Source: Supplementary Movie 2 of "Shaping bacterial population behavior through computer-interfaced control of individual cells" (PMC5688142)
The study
The authors grow Escherichia coli in a microfluidic "mother machine" (one mother cell at the closed end of each narrow channel), measure fluorescence every 6 min, and use projected light to control a gene in each cell separately. Green light activates and red light deactivates the CcaSR-driven promoter of Cerulean CFP.

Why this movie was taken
It shows sample cells given the same changing expression target (steps and a wave). Cell 1 is under individual closed-loop control (light chosen from that cell's own measurements); cell 2 is under open-loop control (light sequence pre-computed from an average-cell model). Top two panels: CFP (cyan) in each cell; yellow outlines of mother and daughters come from constitutive Venus YFP; grey box, region measured for the mother. The red/green strip under each image appears to be the light sequence. Third panel: CFP fluorescence (a.u.), cell 1 blue, cell 2 orange, target thin red. Bottom panel: responsiveness, a model quantity for transcriptional response, same colours. Horizontal axis: 6-min loops, about 100 to 600 (about 10 to 60 h). No scale bar.

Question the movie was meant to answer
How does each cell's CFP level compare with the target over time under the two kinds of control?

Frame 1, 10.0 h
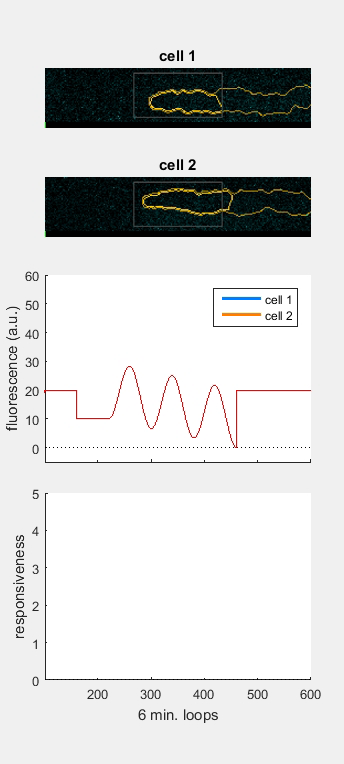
Each mother cell sits at the closed end of its channel, growing and dividing, while its daughters are pushed toward the open end. In the CcaSR system, as known from other work, green light makes the membrane sensor kinase CcaS phosphorylate CcaR, which then activates transcription, here of Cerulean CFP; red light reverses this. CFP appears only after transcription, translation and maturation. If it is stable, as fluorescent proteins usually are, red light stops new synthesis but growth must dilute what is already there, so falling targets should be limited by growth rate.

Both cells now look essentially uninduced: CFP inside the mothers and daughters is no brighter than the surrounding noise, although the constitutive Venus outlines show that the cells are there. The light record has barely begun, with a trace of green at its start, which fits induction just starting toward the target of 20. No fluorescence or responsiveness curve has been drawn yet.

The target then drops to 10, oscillates with declining peaks and troughs, and jumps back to 20. This tests whether feedback can correct a cell's own slow drift in responsiveness, probably from variation in sensor, regulator or growth, which light computed for an average cell cannot see.

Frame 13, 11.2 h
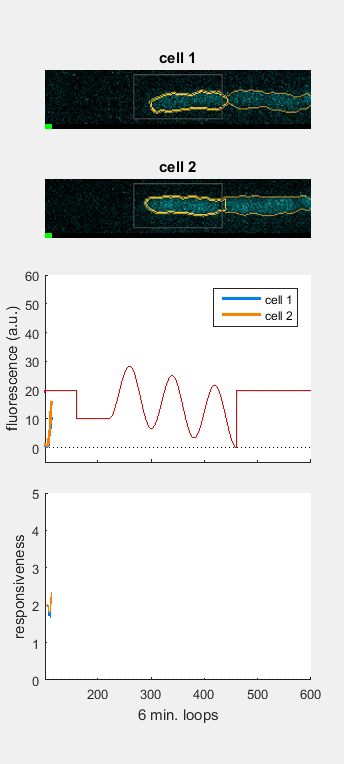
Continuous green light has switched on the CcaSR promoter in both lineages, but CFP stays near background until about 10.6 h. It then climbs steeply: cell 2 reaches about 16 by 11.2 h, and cell 1 appears to lag at about 10. The roughly 40 min delay probably combines CcaR phosphorylation, transcription, translation and Cerulean maturation. Even with growth diluting CFP, synthesis clearly outpaces loss: both mothers divide about twice, roughly 30 min apart, while induction begins.

Daughters brighten before their mothers in both channels at 10.7–11.0 h, when they are about one and a half to two times as bright. Relatives therefore differ in the timing or strength of their response, although uneven light along the channel could contribute.

Both mothers have so far received only green, so their divergence cannot yet reflect different control. It probably reflects cell-to-cell variation: estimated responsiveness starts near 2, dips in both, then rises to about 2.3 in cell 2 while cell 1 stays near 1.7. CFP already in the pipeline could carry cell 2 past 20.

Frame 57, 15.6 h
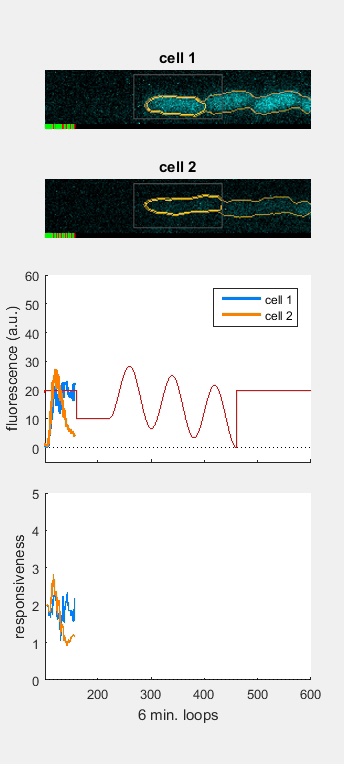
Cell 2 loses CFP while its target is still 20, so the fall is not a response to the coming step down. As suspected, it first overshoots, to about 27 near 12 h. It then falls to roughly 8 by 14.1 h and 4 by 15.6 h, and mother and daughters nearly fade out. Responsiveness drops from about 2.8 to 1, so the precomputed mix of green and red, suited to an average cell, probably drives too little transcription here. CFP halves in nearly an hour between 12.7 and 14.1 h, whereas the mother divides every 30–42 min. Dilution alone would be faster, so some synthesis probably continues. Daughters farther out stay brighter at 13.4 h, probably carrying inherited CFP.

Cell 1 also weakens, with CFP sagging to about 15, but CFP recovers and hovers near 20. Its briefest low, near 12 at 12.9 h, coincides with a one-frame dimming of both channels and is probably partly optical, so the accompanying plunge in estimated responsiveness to about 1.1 should not be read as a real change. Its irregular mix of green and red fits feedback raising and trimming synthesis.

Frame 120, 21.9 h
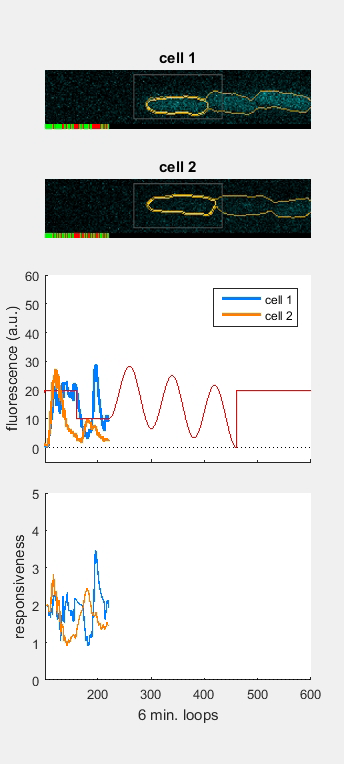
Feedback lets cell 1 return to its target, but only after large delayed errors. Red light around the 16 h step shuts off the CcaSR promoter, and CFP falls from about 22 to 4 by 17.7 h, undershooting 10 as responsiveness slides to about 1. Mostly green light follows, and CFP surges to about 29 near 19.7 h as responsiveness jumps to about 3.4. Transcripts and immature Cerulean made under green probably kept CFP rising after red resumed near 19 h.

The burst belongs mainly to the mother: at 19.7 h she is about twice as bright as the adjacent daughter, which rose only moderately, and cells farther out rose less. A bright daughter appears beside her only when she divides at about 19.8 h and passes on her CFP. A state of that one cell therefore probably produced the surge, rather than a condition common to the channel. CFP then drops to about 10 within roughly an hour, as expected if growth dilutes it with little new synthesis, and ends near target under mixed light.

Cell 2 recovers to about 10 near 18 h as responsiveness peaks at 2.4, then fades to about 2.5. That brief match probably reflects its own drift, since its light cannot answer the later loss. Responsiveness is presumably inferred from CFP, so it does not identify the molecular cause.

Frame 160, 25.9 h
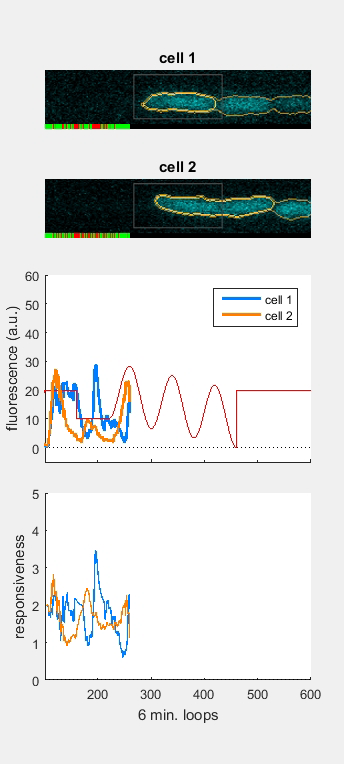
The rising wave exposes a limit of feedback: cell 1 loses CFP while its target climbs, even under nearly continuous green from about 23 h. Its CFP drops from about 9 at 23.9 h to 3 at 24.6 h, at least as fast as its elongation would dilute it, as responsiveness slides to about 0.6. Synthesis has therefore probably almost stopped. With green already on, the controller probably has little further activation to offer. CFP then surges from about 2 to the mid-teens by 25.9 h as responsiveness rebounds to about 2.3. Because the light hardly changed, the cell itself probably recovered its response.

The mother leads this recovery: by 25.6 h she is about twice as bright as the adjacent daughter, and a bright neighbour appears only when she divides near 25.7 h. Yet a more distant relative stays bright until about 24.7 h, so cells in one channel can differ strongly, perhaps partly through inherited CFP.

Cell 2 happens to do better, climbing from about 3 to 22 by 25.2 h under green, with its daughters also brightening. It then levels off short of the target peak of 28 despite continuing green, as responsiveness slips to about 1.5. Its sharp drop at 25.8 h also dims cell 1 and the daughters in that frame, so it is probably optical.

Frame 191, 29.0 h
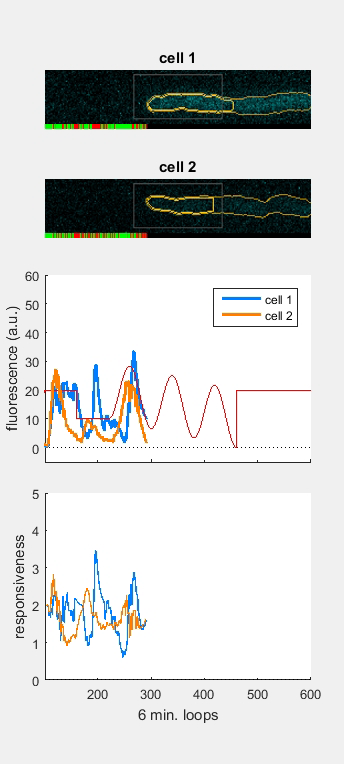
Both cells shed CFP as the wave falls, but cell 1 lands near its target and cell 2 falls far below. Cell 1 first overshoots to about 33 near 26.8 h, after red pulses have begun, as responsiveness reaches 2.9. Transcripts and immature Cerulean probably carry it upward, and this time its daughters brighten almost as much. Under mixed light it drops to about 10, beside the target, by 29.0 h. CFP takes more than an hour to halve, while the mother divides every 36–54 min, so some synthesis probably continues.

Cell 2 holds near 20 until about 26.9 h, then sinks to about 2, with mother and daughters nearly dark. Its late halving in about half an hour suggests little synthesis remains. The precomputed light turns almost solidly red even though this cell is already too low. Both responsiveness estimates end near 1.5, so different light, together with the higher CFP cell 1 starts from, probably explains much of the gap.

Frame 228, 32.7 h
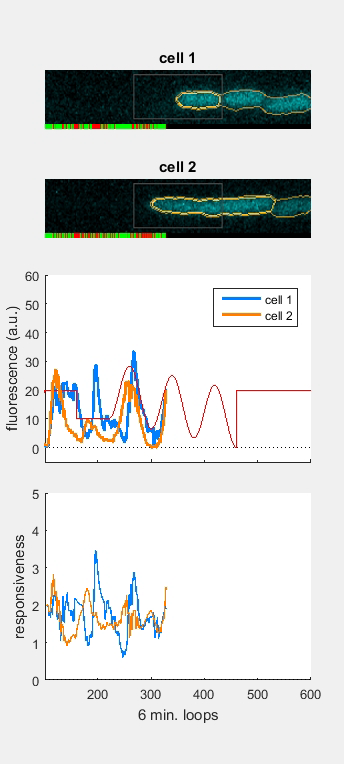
Cell 1 loses its original mother at about 30.4 h. After dividing near 29.3 h, the cell at the closed end hardly lengthens for an hour, then its CFP disappears from that site within one 6-min interval, as the Venus outline breaks up, while its neighbours stay nearly in place. Death with lysis after growth arrest is the likeliest reading, although the movie does not show the envelope. The next cell slides inward, stops short of the old position, perhaps against remains, and becomes the measured 'cell 1'. The plunge of the curve to about 1 therefore reflects an almost empty measuring region: the newcomer still contains CFP worth about 5–6. It divides normally, and near-solid green carries it to about 11 by 32.1 h and nearly 20 by 32.7 h. Its neighbours are slightly brighter during the rise.

Cell 2 is diluted almost to zero under the precomputed red, so its recovery is essentially all new protein. Green mixes in from about 30.3 h and becomes solid near 31 h; CFP climbs clearly after about 31.5 h, then nearly triples in the last 37 min to the high teens. Responsiveness rebounds from about 1.3 to 2.5, so its good match is probably a fortunate upswing rather than correction.

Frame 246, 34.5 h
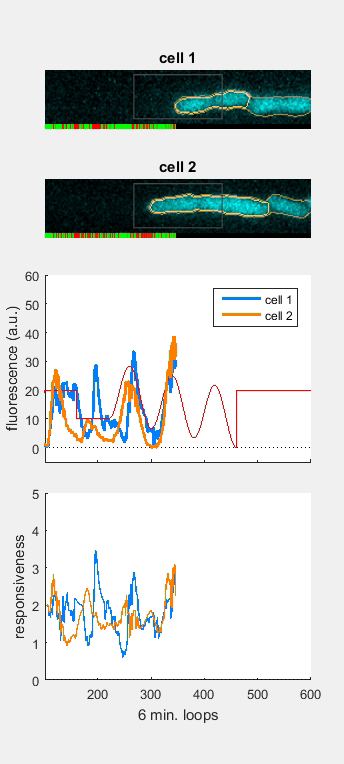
Both lineages make CFP faster than growth dilutes it, and they overshoot as the target peaks at 25 near 34 h. Cell 2 climbs from about 20 to 38 as responsiveness, after a dip, reaches about 3. Its earlier match was therefore a passing upswing, which light planned for an average cell could not restrain. Its daughters brighten too, so the strong response is shared by close relatives.

The cell that replaced cell 1's mother, under nearly unbroken green, rises more slowly and ends near 30, with responsiveness also jumping late. Red appears only at the very end, so its promoter probably stayed active until the overshoot became measurable. Delayed transcripts and immature Cerulean could still push CFP higher. Its neighbours are level with it or only slightly brighter, so the whole end of this channel shares the response.

It divides about twice, roughly 36 min apart, so synthesis is outpacing a normal rate of dilution. Cell 2's abrupt dips near 33.5–33.8 h also dim cell 1 in the same frames and are probably optical, which would disturb its responsiveness estimate as well; its outline also alternately splits and merges mother and daughter.

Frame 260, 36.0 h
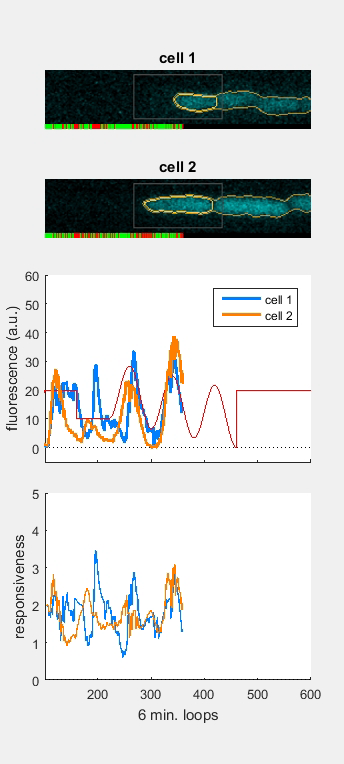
Both lineages now dilute CFP faster than they replace it as the target falls. Cell 1 drops from about 30 to 12, close to its target, while cell 2 falls only from about 36 to 23, well above it. The extra rise that delayed transcripts could have given cell 1 did not materialise.

Each measured cell divides two or three times in 1.5 h, which would cut CFP to roughly a quarter without synthesis. Cell 1 therefore probably keeps making some CFP, and cell 2 considerably more. Daughters dim with their mothers, though cell 2's adjacent daughter stays slightly brighter, so sister cells share most of the decline.

Cell 1 receives mixed light whose red pulses probably restrain synthesis, but responsiveness also falls from about 2.7 to 1.3, so the landing is not purely correction. Cell 2 gets a short red block near 34.8 h and unbroken red only from about 35.5 h, late relative to the CFP it carried out of the peak. Its responsiveness falls from about 3 to only 1.9, so transcripts made before the red probably kept its decline slow.

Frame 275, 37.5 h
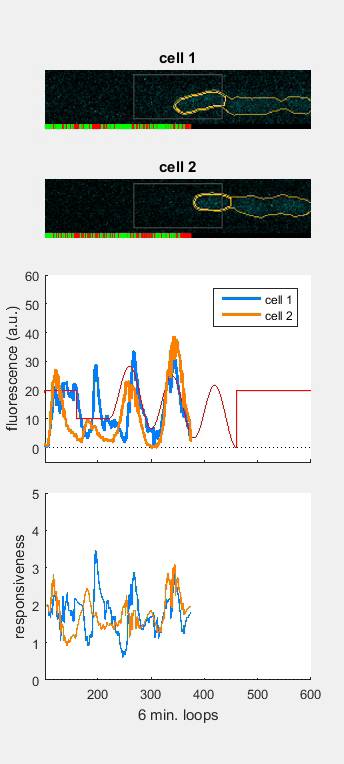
Cell 2 also loses its original mother, at about 37.4 h. After a division near 36.1 h, the cell at the closed end lengthens only by roughly a third in more than an hour. Its CFP falls only from about 15 to 10, while the neighbouring cells, under the same red light, fall from nearly 20 to about 7. This supports growth as the main route by which CFP is cleared: the cell that nearly stops growing keeps its protein. The end cell then vanishes within 6 min while its neighbours barely move, probably by death and lysis, although the envelope is not shown. The next, already dimmer cell slides inward, stops short of the old position, and becomes the measured 'cell 2'. The last steep fall of its curve, from about 9 to 2, is therefore largely a change of cell and of what lies in the measuring region, not dilution.

Cell 1 falls more gently, from about 12 to 4 near the trough of the wave, across two divisions about 36 min apart. Mixed light until red takes over near 36.5 h probably kept some synthesis running. Responsiveness holds near 2 in cell 2 and climbs from 1.3 to about 1.8 in cell 1; with the promoter off, these estimates probably drift toward an average. The two curves' convergence thus says little about correction.

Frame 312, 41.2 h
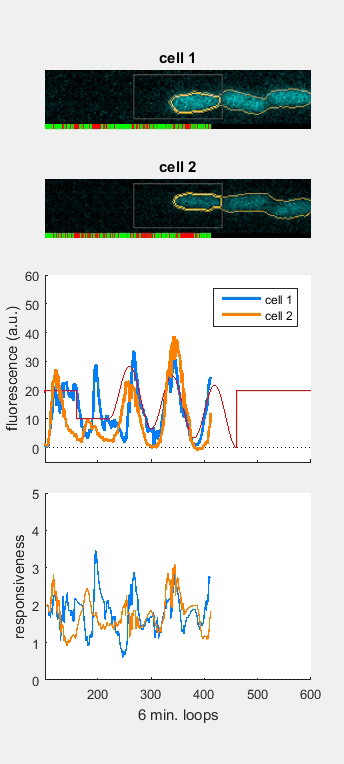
Both lineages reinduce CFP for the last wave, but cell 1 responds earlier and more strongly. Growth first dilutes both end cells below the target's trough of about 3–4, so their 37.5 h convergence was a crossing on the way down. Feedback returns cell 1 to mostly green light from about 37.7 h, before its CFP bottoms out near 1. CFP then climbs from about 3 at 39.3 h to 24 at 41.2 h, slightly above target, as responsiveness rises to about 2.7.

Cell 2's position is now held by the replacement cell, which divides normally. It gets a longer red block, mixed light from about 38.2 h and mostly green from about 38.9 h, yet reaches only about 2 by 40.6 h before jumping to 12. The extra red cannot explain the whole lag, so this cell probably activates weakly at first. Its estimated responsiveness sat smoothly near 2 under red, then fell to about 1.1 when green yielded little CFP. This supports the idea that an off promoter reveals little about responsiveness. Cell 1's neighbours do not clearly lead it this time, whereas cell 2's become slightly brighter than their mother.

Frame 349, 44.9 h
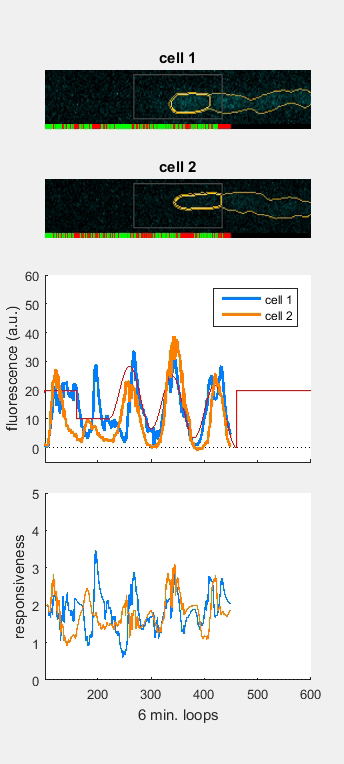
Both lineages pass the last crest and then dilute their CFP, but this time feedback performs worse near the peak. Cell 1 slips from about 24 to 17 as its responsiveness sags to about 1.7, then surges to about 28 near 43.1 h, when the target is already falling. Predominantly green light and a rebound in responsiveness to 2.7 probably drove this second burst. Feedback switches to solid red at about 42.6 h, yet CFP keeps rising for another half hour, as expected if transcripts and immature Cerulean are still in the pipeline. CFP then drops to about 5 by 44.9 h, halving roughly every 40 min, close to the interval between divisions, so growth probably dilutes it with little synthesis. Its daughters fade too.

Cell 2 completes its delayed activation, peaking near 25 close to the target crest as responsiveness jumps to 2.8, then falls to nearly zero. Its decline starts under mixed light, as responsiveness drops, so the good timing is probably again fortunate. Its daughters keep some CFP after their mother darkens.

Under red, both responsiveness estimates drift smoothly toward 2, again suggesting they are poorly informed when the promoter is off.

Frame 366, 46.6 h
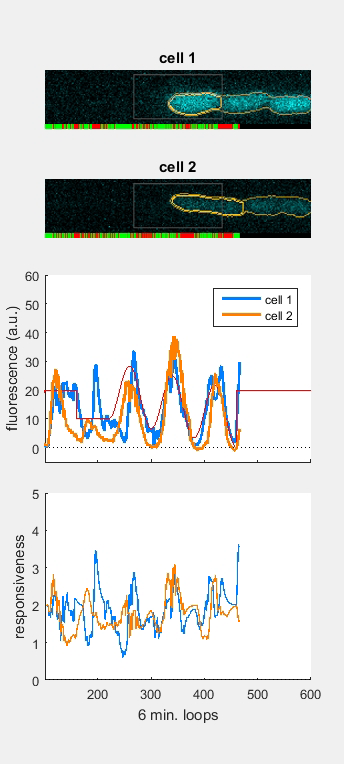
Both lineages dilute CFP to near background under red, then restart synthesis, but the same early green produces far more protein in cell 1. Green returns near 45.5 h in both channels, before the target steps from near zero to 20 at about 46 h. Both light programs therefore appear to anticipate the slow chain from CcaR activation to mature Cerulean.

Cell 1's mother shows CFP by 46.0 h, reaches the mid-teens by 46.3 h and about 29 by 46.6 h, despite dividing about twice, roughly 42 min apart. Unlike the first induction, she leads: near 46.1 h she is about one and a half times as bright as her neighbours, or more. A cause acting along the whole channel, such as a fixed gradient of light, therefore cannot explain every lead or lag. Cell 2 reaches only about 6, its daughters again leading the mother.

The estimates of responsiveness, near 2 in both under red, split once CFP appears, to about 3.6 and 1.6. This supports the idea that an off promoter hides differences between cells. Feedback appears to have just switched cell 1 back to red, too late to prevent overshoot, and delayed CFP could add to it.

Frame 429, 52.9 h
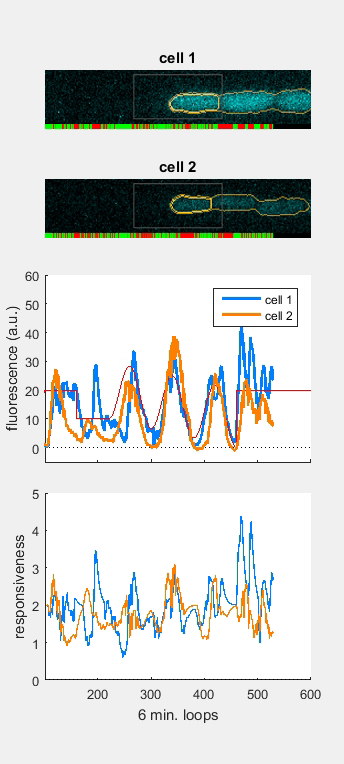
Feedback holds cell 1 around the target but makes it swing, while cell 2 drifts away under its fixed program. As suspected, cell 1's CFP keeps climbing after the switch to red, to about 42 near 47 h. This first burst is mainly the mother's: just before she divides she is nearly twice as bright as the adjacent daughter, and a bright neighbour appears by division. CFP falls to about 20, rebounds to nearly 40 by 48.7 h, with daughters equally bright, then dips to the mid-teens and makes smaller peaks near 28. Alternating blocks of red and green accompany these swings, fitting a correction that arrives late: CFP must mature before it is measured, and growth must dilute it afterward. Responsiveness spikes above 4, twice, then dips near 1, so real changes in the cell, or delayed CFP misread by the model, probably add to the swings.

Cell 2 reaches about 23, sags, recovers to almost 20 near 51 h, then falls to about 8 as responsiveness drops to 1.3. Its finely mixed light stays much the same after about 47 h, so these later changes probably arise within the lineage. Its daughters dim too, while cell 1's adjacent daughter ends slightly brighter than the mother.

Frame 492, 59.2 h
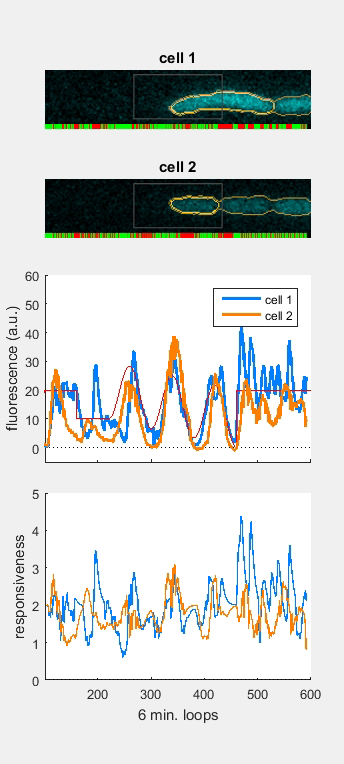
Feedback keeps cell 1's CFP swinging around 20, whereas cell 2 reaches the target only briefly. In cell 1, CFP nears 28 around 54 h, dips to the mid-teens, and surges to about 37 near 56 h as responsiveness reaches 3.6. The mother alone surges: she reaches almost twice the adjacent daughter's CFP, and a bright daughter appears only when she divides at about 56.2 h. CFP then falls to about 13–17 and recovers to about 25 as responsiveness rebounds from 1.2 to above 2. Alternating green and red light continues, so late-maturing CFP and slow dilution probably still delay correction of the cell's own bursts. Feedback thus seems to prevent a lasting offset better than it suppresses fast fluctuations.

Cell 2 climbs from 8 to about 22 near 55 h, holds near 15 for some two hours, then slips to about 8 as responsiveness falls from 2.6 to 0.8. Its light mix barely changes, again pointing to drift within the lineage, and its daughters dim too.

From about 53.5 h cell 1's mother divides at about one and a half times her length of a few hours before, and her newborn halves are longer too. She therefore probably divides later in her cell cycle, rather than merely being outlined together with an unseparated daughter.

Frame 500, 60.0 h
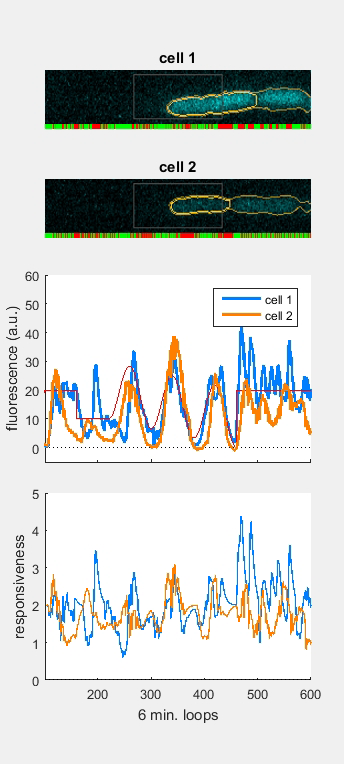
Feedback ends the run with cell 1 near its target, while cell 2 finishes at about a quarter of it. Cell 1's CFP eases from about 25 to just under 20 under finely mixed light, and its responsiveness settles from about 2.4 to 2. Cell 2 fades from about 8 to 5, its responsiveness staying near 1. Its program cannot counter this loss, and its daughters remain dim too.

Cell 1's mother elongates without an obvious constriction, then splits into roughly equal halves at 59.7 h. This favours delayed division at large size, although an unresolved septum remains possible. Its outline lengthens by about a quarter in the next 18 min, a doubling time near 55 min. Cell 2's, after dividing by 59.5 h, lengthens by about three quarters in half an hour, a doubling time under 40 min. Slower growth would dilute CFP less, so part of cell 1's apparent responsiveness could reflect growth rather than transcription. Cell 2's CFP falls more slowly than its growth alone would predict, so it probably still makes some.

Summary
CcaSR links light to growth: green light drives CFP transcription, red light stops it, and growth dilutes the protein already made, with divisions mostly 30–50 min apart. Both lineages start dark (10.0 h). CFP appears after about 40 min of green and overshoots in cell 2. Cell 2 then fades to about 4 by 15.6 h under its fixed program, while feedback brings cell 1 back near 20. Cell 1 still surges to 29 near 19.7 h against a target of 10. During the wave (about 23–46 h), both lineages induce under green and dilute CFP under red, often late. Each loses its original mother on the way: the end cell slows or stops growing, then vanishes within 6 min (cell 1 at about 30.4 h, cell 2 at about 37.4 h), and the next cell takes its place in the measurement. Both lineages overshoot the second crest, cell 2 to 38 near 34 h. After the step to 20 at 46 h, cell 1 peaks near 42, then swings around the target; cell 2 mostly stays below it and ends near 5 (60.0 h). Delayed CFP, slow dilution and drifting responsiveness probably cause most of these errors.

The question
The movie answers this partly. On the plateaus, closed-loop cell 1 keeps returning to target, although with large swings, whereas open-loop cell 2 drifts away for hours: compare 12–16 h, 18–22 h and especially 47–60 h. The 60.0 h frame, with its full traces, shows this best. On the wave the advantage is inconsistent. Cell 1 misses the first rise (24.6 h, about 3) and bursts after the last crest (43.1 h), while cell 2 sometimes matches by chance. Feedback here limits lasting offsets better than fast fluctuations. Drift is expected without feedback: in Supplementary Movie 3, two cells given the same open-loop light peak near 60 and 33 against a target of 20. With one lineage per mode, each represented by two successive cells, and one-frame dips that dim both lineages together, the movie illustrates the contrast but cannot establish average performance.

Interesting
Both original mothers probably die. Cell 1's stays nearly constant in length for an hour before vanishing. Cell 2's, growing slowly, keeps CFP near 10 while its neighbours fall to about 7 under the same red light. The replacements never reach the old position, perhaps because remains block the end. Loss of the end cell is clear; lysis is a guess. Ageing, imaging light or expression burden could contribute. Phase contrast, propidium iodide and an unilluminated control would separate these.

At the first induction (10.7–11.0 h) daughters brighten before mothers in both lineages, and the same lead appears in both lineages of Supplementary Movie 3. In other work, old-pole daughters elongate more slowly and carry fewer expressed gene products [PMC11578582]; uneven light is the alternative. Later leads are inconsistent, and cell 1's mother leads at 46.1 h. Uniform illumination, a light-independent CFP promoter and pole-age tracking would help.

Cell 1's largest bursts often belong to the mother alone: near 19.7, 47.0 and 55.9 h she is about twice as bright as the adjacent daughter, until division makes a bright sister. Slow declines, in contrast, are usually shared along the channel. This suggests fast changes in single cells, perhaps in CcaS, CcaR or chromophore, on top of slower inherited or shared states. Confidence in the pattern is good, in the cause low. Tagged CcaS and CcaR with a second constitutive reporter would test it.

